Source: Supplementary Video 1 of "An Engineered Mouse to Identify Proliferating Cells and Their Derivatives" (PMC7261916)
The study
The authors insert a tamoxifen-inducible Cre (Cre-Ert2) at the start codon of the mouse Aurkb gene, which encodes aurora kinase B, a protein that works in chromosome segregation and cytokinesis. They test this allele as a lineage-tracing tool in cultured cells, embryos and adult tissues.

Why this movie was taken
It is part of the test of the allele in culture. The cells are mouse embryo fibroblasts (MEFs) carrying AurkbERCre/+ and the R26ReYFP/+ reporter, grown in 10% FBS medium at 37°C and 5% CO2 in an IncuCyte live-cell system. 4-OH tamoxifen was added to activate Cre, which recombines the reporter so that the cell can make YFP. One panel: phase contrast (grey) with YFP, recorded in the GFP channel, overlaid in green. Imaging followed tamoxifen addition and lasted about a day (22 h in the methods, 24 h in the legend). No clock or scale bar is visible in the frames supplied; the frame interval is not stated.

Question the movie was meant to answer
After tamoxifen, does YFP appear in any cells, when, and how does it relate to what those cells do?

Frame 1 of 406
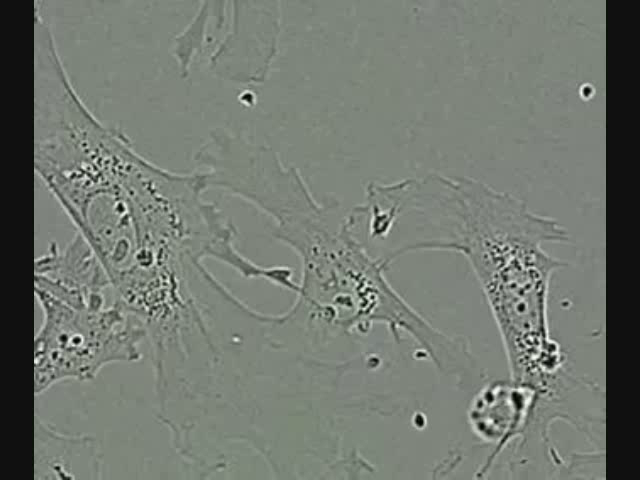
These mouse embryo fibroblasts carry a two-part recorder of proliferation. One Aurkb allele makes Cre-ERT2 in place of aurora kinase B, while the other should still supply the kinase needed for chromosome segregation and cytokinesis. In other cells, Aurkb expression rises in G2 and peaks around mitosis, so Cre should be made mainly in cells that are cycling. Cre-ERT2 stays in the cytoplasm, held by Hsp90, until 4-OH tamoxifen lets it enter the nucleus and remove the stop cassette before YFP at Rosa26. That change is permanent and inherited, so YFP records past Cre activity and should lag it by the hours needed to make and mature the protein. The test is whether YFP appears only in some cells, and whether those cells divide.

At the start, no cell shows YFP clearly above background, so the reporter appears silent. The large fibroblasts are sparse, flat and adherent, with thin lamellae and tapering processes. An intact nucleus with nucleoli in the large cell at one edge indicates interphase, and dense granules, probably vesicles and other organelles, surround the nuclei. One rounded body against a spread fibroblast contains large dark inclusions; it could be a dying or poorly attached cell, and nothing yet identifies it as mitotic.

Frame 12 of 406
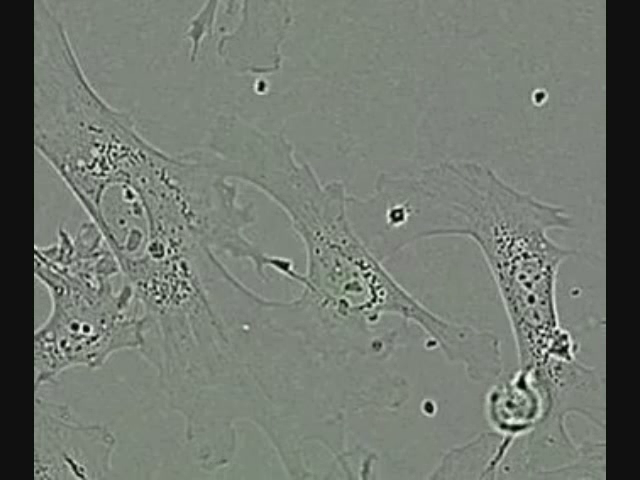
The central fibroblast may be the first to reveal its reporter: a weak haze in the YFP channel now sits over its nucleus and the surrounding granules, while the large neighbour and the fibroblast beside the rounded body show no comparable signal. If this is YFP, Cre probably acted in that cell earlier, since the protein needs hours to be made and mature. It is faint enough that autofluorescence from the thick, granule-rich cell centre remains possible; a steady rise would favour YFP. The cell is still spread, with no sign of mitosis, so any Cre activity here precedes a visible division.

The same cell has extended the end of its process into a broad, thin lamella, probably through actin-driven protrusion with new adhesions. The changes came in a single step, followed by near-identical images, so their speed cannot be judged. The rounded body has reorganised its dark inclusions but not divided, leaving its identity open.

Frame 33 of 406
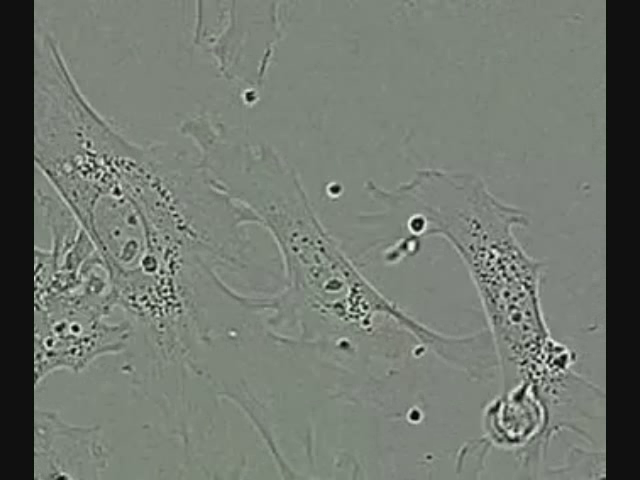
The fibroblasts keep remodelling their edges in interphase, and none has convincingly switched on the reporter. The haze over the central cell's nucleus and granules has not risen and is now, if anything, fainter, so my earlier reading of it as possible first YFP is weakened. Stable YFP should build up in a recombined cell, so autofluorescence or background in the weak overlay is now more likely. Cre could still have acted without enough mature YFP to see.

The dark, narrow process in the gap between the central cell and its large neighbour thins and disappears, probably by adhesion release and actomyosin-driven retraction. The central cell's far lamella becomes a thin fan with curved edges, while the fibroblast beside the rounded body pulls its lamella back from the central cell. Nucleoli remain visible in the larger cells, arguing against mitosis. The rounded body deforms and rounds again without dividing.

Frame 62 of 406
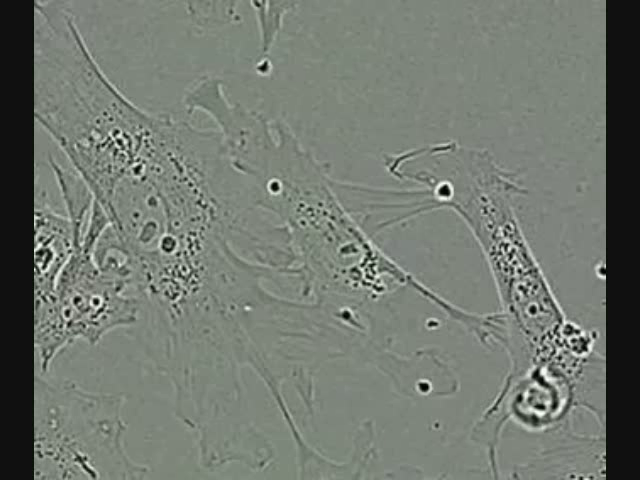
The fibroblasts are still in interphase and reshaping through traction and retraction, with no convincing YFP. The central cell withdraws the broad lamella at the end of its trailing process, leaving a thin, straight cable with a splayed tip against its neighbour. This suggests that actomyosin tension is pulling in membrane between the adhesions that still hold. Its opposite end keeps a sharper-edged fan, so the cell stays stretched between two anchored ends.

The fibroblast beside the rounded body narrows and straightens its flank, and the edge of its far lamella folds into a dark rim, probably a ruffle where protruding membrane has lifted off the substrate. Fine strands now span from this lamella to the central cell; they could be retraction fibres or folds in a thin sheet.

Nucleoli remain distinct in all three cells, arguing against mitosis. The rounded body rearranges again without dividing. The whole field also shifts, so the cells' displacement is not good evidence of migration.

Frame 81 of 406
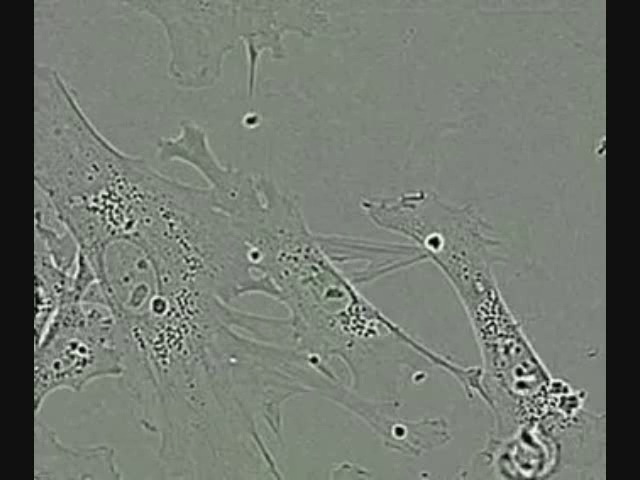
The fibroblast beside the rounded body changes most, with its nucleus and granules drawing closer to that body while the cell stays stretched. Inside the nucleus, the nucleoli give way to two short dark bars flanked by bright zones. Thickening of the nucleus as the cell narrows, or a focus change, could produce this contrast. Condensing chromosomes are possible too, but without cell rounding or a cleavage furrow I would not call it mitosis.

Elsewhere, tension keeps reshaping interphase cells. The central cell's forward fan narrows into a stalk with a flared tip, and concave gaps open between it and the large neighbour, probably as membrane pulls back between remaining adhesions. The thin lamella below them also draws into a process with a fanned end.

A faint YFP-channel haze is again discernible over the central nucleus, reopening the possibility of early YFP. Background haze also fluctuates in this interval, so a sustained rise is still needed.

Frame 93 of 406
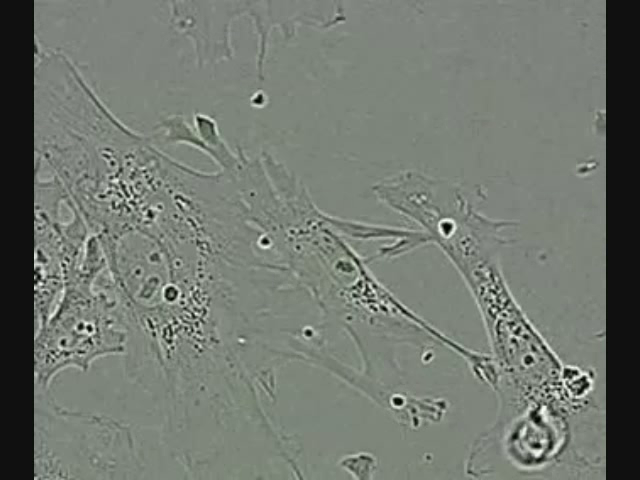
The central fibroblast still gives no firm evidence that its reporter has switched on. The weak YFP-channel signal stays over its nucleus and also appears in its forward tip, which has folded into a thick, dark flap. Soluble YFP would fill the nucleus and cytoplasm and look strongest where the cell is thick, whereas autofluorescence should favour the granules, which are sparse in that tip, so early YFP is possible. However, the nuclear signal is no stronger than the haze seen there in the second recorded image and is similar to haze over parts of the field without a bright cell, so it is not yet building up as new YFP should. The cell is spread with a clear nucleolus and has not divided in this movie.

The fibroblast beside the rounded body is in interphase: its two dark bars have given way to a compact, round nucleolus in an intact nucleus, making condensed chromosomes an unlikely reading of the last frame. Its ruffled front re-spreads as a thin lamella, while strands toward the central cell gather into thicker cables, probably under tension. The central cell's lamella refills the gaps beside its large neighbour, showing that earlier retraction was reversible.

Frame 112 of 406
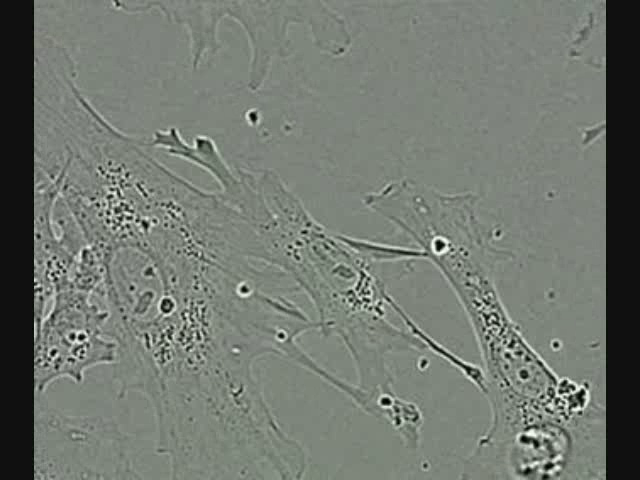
The central fibroblast has not built up its reporter steadily: the weak YFP-channel signal over its nucleus and folded forward tip rises and falls, and is fainter now. Mature YFP is generally long-lived, so these swings more likely come from the compressed overlay than from synthesis or loss. Its recurrence in the same cell still fits early YFP, so expression remains possible but unproven.

Meanwhile, tension consolidates the contacts between the cells. The strands joining the central cell to the fibroblast beside the rounded body merge into one thicker cable. The central cell's trailing process loses its splayed foot and ends in a tapered bulb beside that neighbour, probably because its small adhesions released. The forward tip splits into blunt prongs, suggesting uneven retraction between anchors. The three large fibroblasts keep intact nuclei with nucleoli, so they remain in interphase. The rounded body's inclusions scatter into smaller clumps without division, which fits a dying cell but does not prove it.

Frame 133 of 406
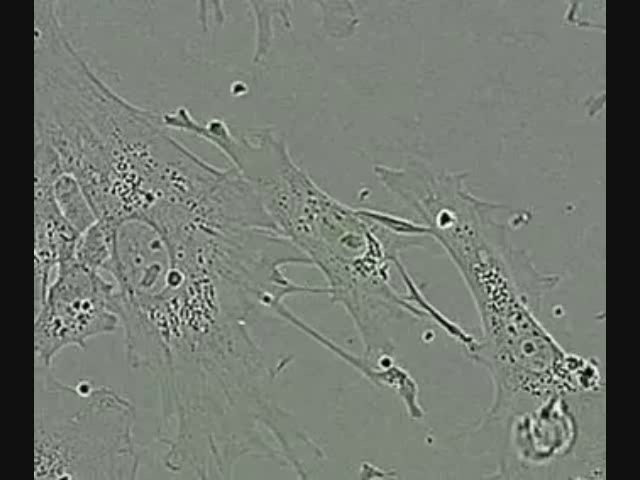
The central fibroblast now gives the strongest hint so far of reporter expression: the YFP-channel signal rises over its nucleus, brightest around the nucleolus, and a fainter haze spreads into the lamella toward its forward tip. The two other large fibroblasts do not match it. Signal in nucleus and granule-poor lamella fits soluble YFP better than granule autofluorescence, but the rise appears only in the latest image, so it must persist. If playback is even, we are 7–8 h in, enough time for recombination, synthesis and maturation. The cell is still spread with a clear nucleolus, so it has not divided during the movie.

Tension continues to reshape its edges. Its trailing process tapers and frays into a forked base, while the sheet behind the forward stalk re-spreads, suggesting that protrusion is shifting from the pronged tip. Concave gaps reopen toward the large neighbour, probably as membrane withdraws between adhesions. The rounded body becomes pointed and irregular without dividing, so its identity stays open.

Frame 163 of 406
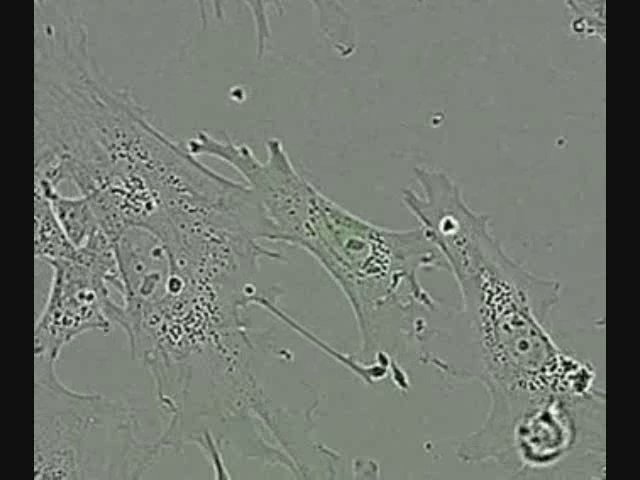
The central fibroblast has now very probably switched on its reporter: the YFP-channel signal seen last time has persisted and strengthened, filling the nucleus around the dark nucleolus and spreading into the surrounding cytoplasm. My suggestion that overlay fluctuations explained it now looks less likely, though they may have affected the earlier faint readings. A sustained rise in one cell fits accumulating YFP after recombination. Its large neighbour and the fibroblast beside the rounded body remain without comparable signal. With even playback this is about 9 h in, and the cell has shown no division, so Cre acted without a mitosis here, possibly in G2 or from low Aurkb expression.

The cell also loosens its hold on its surroundings. Its trailing process lets go beside the neighbouring fibroblast and shortens to a stub, probably as actomyosin pulls against failing adhesions. The thick cable between them then gives way to a thin lamella. Strands toward the large neighbour withdraw, leaving one smooth concave edge, typical of membrane under tension between anchors.

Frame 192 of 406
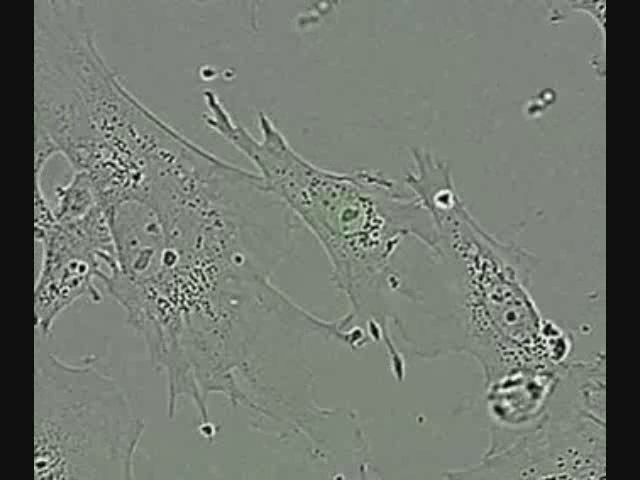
The central fibroblast keeps its reporter on: YFP-channel signal has held over its nucleus and surrounding cytoplasm through every image since the last note, with the nucleolus standing out as a darker body inside it. This persistence is what stable YFP made from a recombined locus should show, and it further weakens the flicker explanation. It has not clearly brightened, so synthesis may be slow or the overlay may hide a modest rise. The nucleus is intact and the cell still spread, so expression continues without a division. Neither large fibroblast beside it shows comparable signal.

The same cell swings its forked forward tip away from the large neighbour, and its outer flank later folds into a dark rim, probably a ruffle. Below, the taut cable running from the neighbour flattens into a paler sheet edge, suggesting relaxed tension or renewed spreading. The refractile clump that has clung to the rear of the fibroblast beside the rounded body since the start draws into a denser, smoother mass, so it is probably attached debris rather than something newly shed. The rounded body deforms again without dividing.

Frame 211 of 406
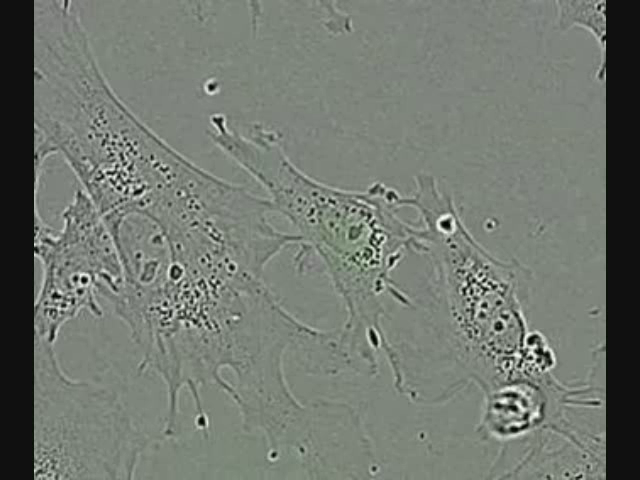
The central fibroblast keeps its reporter on: YFP has stayed over its nucleus and adjacent cytoplasm throughout, without a clear rise, as expected for long-lived protein made slowly from a recombined locus. With even playback this is about 12 h in, and its intact nucleus and nucleolus show it still has not divided. Its two large neighbours remain without comparable signal.

Meanwhile, the cells trade contacts. The large neighbour's tapered tip flattens into a thin, fringed sheet first; later a gap opens between it and the central cell, leaving pointed bridges where adhesions probably still hold. As the neighbour's tip lets go of the foot where it had met the central cell's rear sheet, the dark, spindle-shaped remnants there are left beside the central cell's rear. The outer one then collapses into a thin, wavy thread, suggesting that its contents drew back or tension eased, while the rear sheet spreads around the inner one. Its forward prongs become joined by a thin sheet with a ruffled edge, so protrusion has resumed there.

The rounded body regains a smooth outline, its inclusions now short dark bars, but it does not divide; condensed chromosomes cannot be distinguished from debris.

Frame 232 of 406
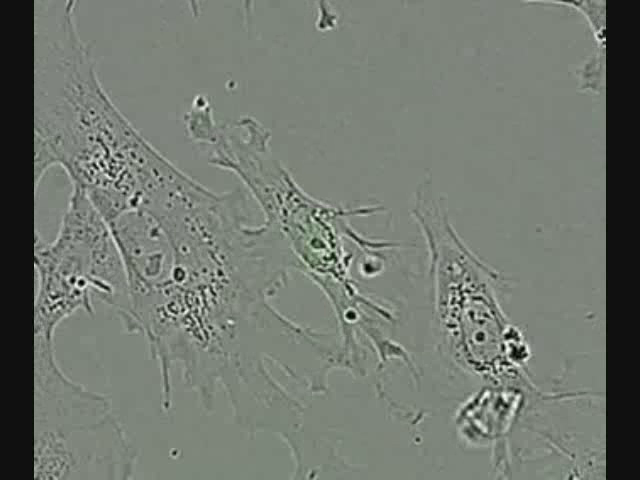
The central fibroblast is pulling in its cell body while its reporter stays on. YFP over the nucleus and nearby granule-rich cytoplasm reaches its highest level so far just before the sharpest narrowing, which fits continued synthesis. It is no brighter once the cell has narrowed, and looks somewhat weaker, so the overlay's fluctuations are still large beside one-step changes and only the longer rise is reliable. A dark nucleolus is still visible, so this contraction is not evidence of mitosis. With even playback this is about 13 h in, and its large neighbours still show no comparable YFP.

The cell also breaks contact with the fibroblast beside the rounded body. The strands between them first draw out straight, then end freely, probably as retraction fibres left where tension beat adhesion. A refractile bead leaves that neighbour and ends up close to the central cell, perhaps debris carried on a strand. Meanwhile the forward tip keeps ruffling and spreading.

The rounded body deforms again without dividing; after so many hours, normal mitosis is unlikely, and a dying cell fits better.

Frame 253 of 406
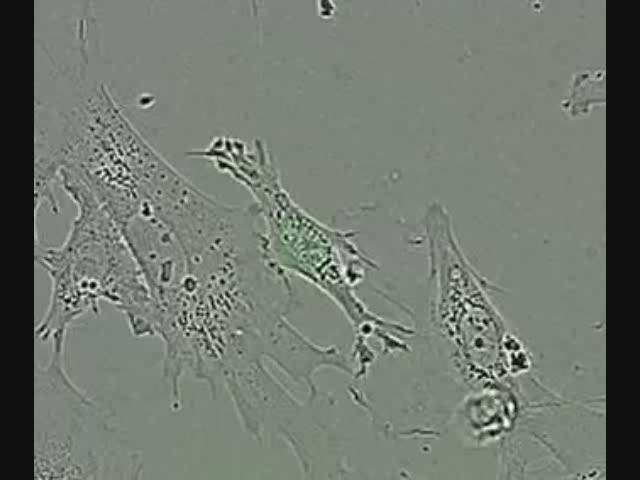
A second cell in the culture has YFP: during this interval a field shift brings part of a fibroblast in at the edge, with signal at least as strong as the central cell's, before another shift hides it again. Because its body and history lie out of view, its onset and any division cannot be judged. It does show that reporter expression is not unique to the central cell, while the large neighbours still lack comparable signal.

The central fibroblast keeps its YFP, now spread more broadly over the cell centre and briefly visible in its forward tip, as a soluble protein should be. Granules now obscure its nucleolus, but the cell stays elongated, without rounding or a furrow, so division is not evident about 14 h in. The cell pulls its rear into a narrow stalk with splayed fingers, leaving the neighbour's sheet, and its forward tip folds into short prongs; both suggest contraction outpacing adhesion. The refractile bead is now against its flank beneath a ruffled edge, possibly being engulfed.

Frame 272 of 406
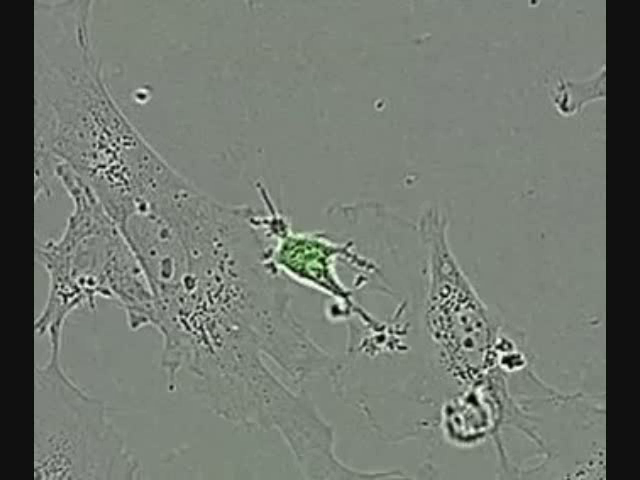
The central fibroblast abruptly contracts into a compact, thicker body, a possible start of mitotic rounding. Its forward process collapses to a short stub with spikes, its rear stalk thins to a thread ending in a branched foot, and a bright phase halo now borders the body. This happened in one recorded step, at most about half an hour, and then held. In other cells, mitotic entry raises RhoA-driven cortical tension and dismantles adhesions, leaving retraction fibres much like these. The cell is still angular, though, and granules hide any chromosomes, so strong interphase contraction or early death would also fit.

YFP is clearly brighter: its peak about doubles in this step and the summed signal rises by roughly 40–70% over a similar lit area. That is fast for synthesis alone, so the thicker cell probably concentrates the protein and lifts dim YFP above the level the overlay can show, with new synthesis perhaps adding. With even playback this is about 15–16 h in, so the reporter came on hours before this rounding.

The large neighbour re-spreads its lower sheet, filling earlier gaps, and still lacks comparable YFP, as does the other fibroblast, whose nucleoli remain distinct. A refractile bead now sits outside the central cell's stalk; if it is the same bead, it was not engulfed.

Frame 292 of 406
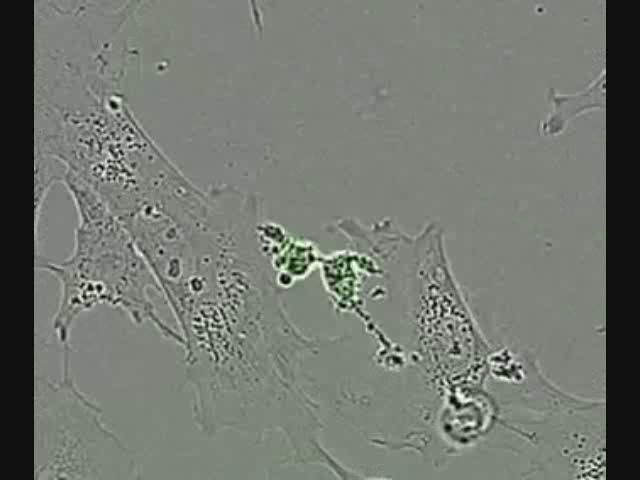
The central fibroblast now appears to divide. It is two lobes of similar size joined by a narrow, phase-bright neck, as expected when an actomyosin ring pinches a cell in cytokinesis. It first stayed compact and haloed, then lengthened slightly before the constriction appeared in a single recorded step, so furrowing itself was not captured. This strengthens the mitotic reading of the earlier contraction. However, no metaphase plate or separating chromosomes are visible, and the cell's ragged, granular outline leaves fragmentation during death possible. Two lobes that re-spread, each with a nucleus, would settle it.

Both lobes carry YFP, as expected if daughters share the existing protein and inherit the recombined locus. With even playback this is about 16 h in, so YFP preceded the apparent division by hours. Cre therefore marked a cell before it divided, perhaps in G2 or from low Aurkb expression earlier. The large neighbours remain spread and lack comparable signal.

The rear stalk's splayed foot has shrunk to a knob, probably as weak adhesions released, but still tethers one lobe.

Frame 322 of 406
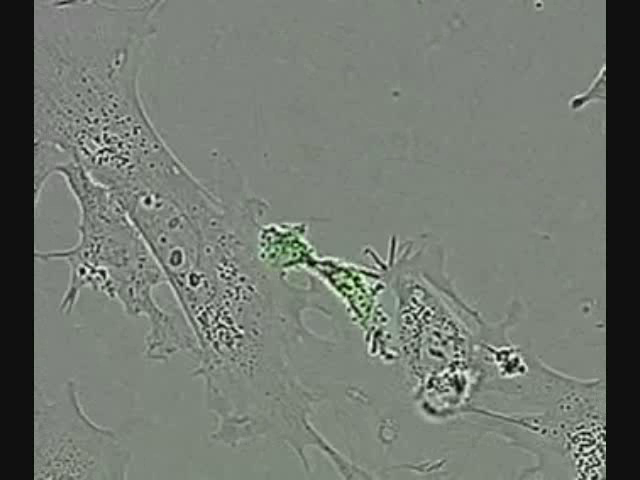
The two halves of the central fibroblast are re-spreading, which supports cytokinesis over fragmentation during death. After an initial pause, the half still tethered by the rear stalk widens along it, and granules and YFP fill what had been a beaded thread. That old adhesion probably gave it a track for re-spreading; in other cells, daughters respread along retraction fibres into the mother's footprint (PMC7614879). The other half absorbs its knobbly edge into a broader, ruffled margin. The bright halo then weakens as both flatten, consistent with falling cortical tension and renewed adhesion after mitosis.

A narrow, now darker bridge still joins them, drawn out as they separate, so abscission is not evident. An oval outline appears briefly in the tethered half and could be a re-formed nucleus, but a nucleus in each half is not yet clear.

Both halves keep YFP, in nearly equal amounts before they flatten, as expected for inherited protein and a recombined locus, about 17–19 h in if playback is even. The adjoining fibroblast's front collapses into spikes, probably retraction fibres, and it still lacks comparable YFP, as does the large neighbour.

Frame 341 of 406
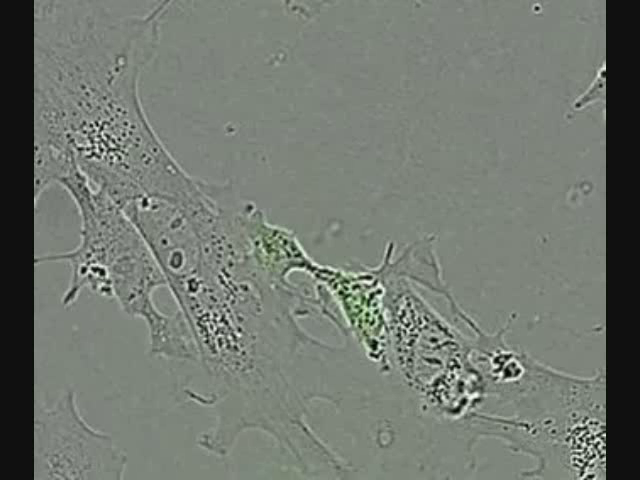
The two probable daughters of the central fibroblast keep re-spreading, as expected when cells rebuild adhesions and lower cortical tension after mitosis. In a single recorded step, the half next to the large neighbour loses its knobbly edge and bright halo and settles into a flatter, smoother patch. The tethered half broadens into a wedge, its fingered foot drawn together into one tapered end. A thin, granule-lined bridge still joins them, so they remain connected, and with no clear nucleus in either, completed division is probable rather than proven.

Both halves retain YFP about 18–20 h in, if playback is even. It looks weaker in the flatter half, probably because the same protein now lies in a thinner layer rather than because it was lost or unequally inherited.

The adjoining fibroblast replaces several of its spikes with a thin, strand-edged sheet, showing that its collapsed front can protrude again. It still lacks comparable YFP, as does the large neighbour. The rounded body loses its smooth, phase-bright rim without dividing. It has lost and regained that rim before, so this change alone does not show degeneration.

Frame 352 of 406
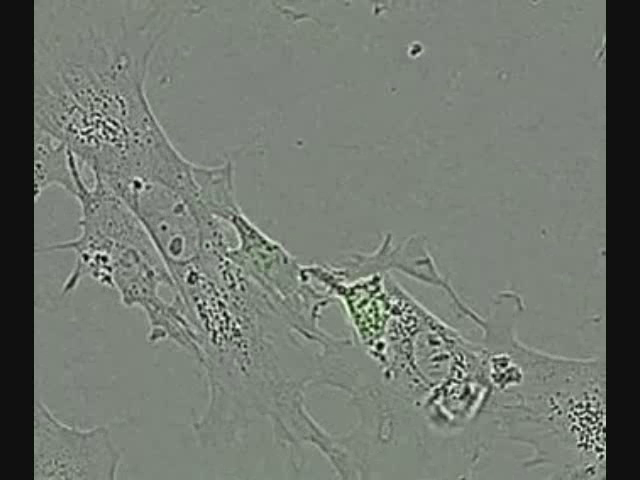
The two probable daughters of the central fibroblast are loosening their last link, a possible late step of cytokinesis. The half beside the large neighbour first flattens into a thin, smooth-edged cell with a pointed tip, while a dark bridge still runs straight to its sister. After a pause, that bridge becomes a short, ragged stub on the tethered half, and only pale membrane remains where it met the flatter half. Traction from the re-spreading cells may have pulled it apart, or abscission may have cut it; the break itself was not captured, and a thin strand could persist. Each half holding its shape as the link weakens favours division over fragmentation, but neither shows a clear nucleus.

Both halves keep YFP about 19–21 h in, if playback is even. It is fainter in the flatter half, again probably reflecting its thinness.

The adjoining fibroblast has an oval nuclear outline around dark bars, so these are more likely nucleoli than mitotic chromosomes. It and the large neighbour still lack comparable YFP.

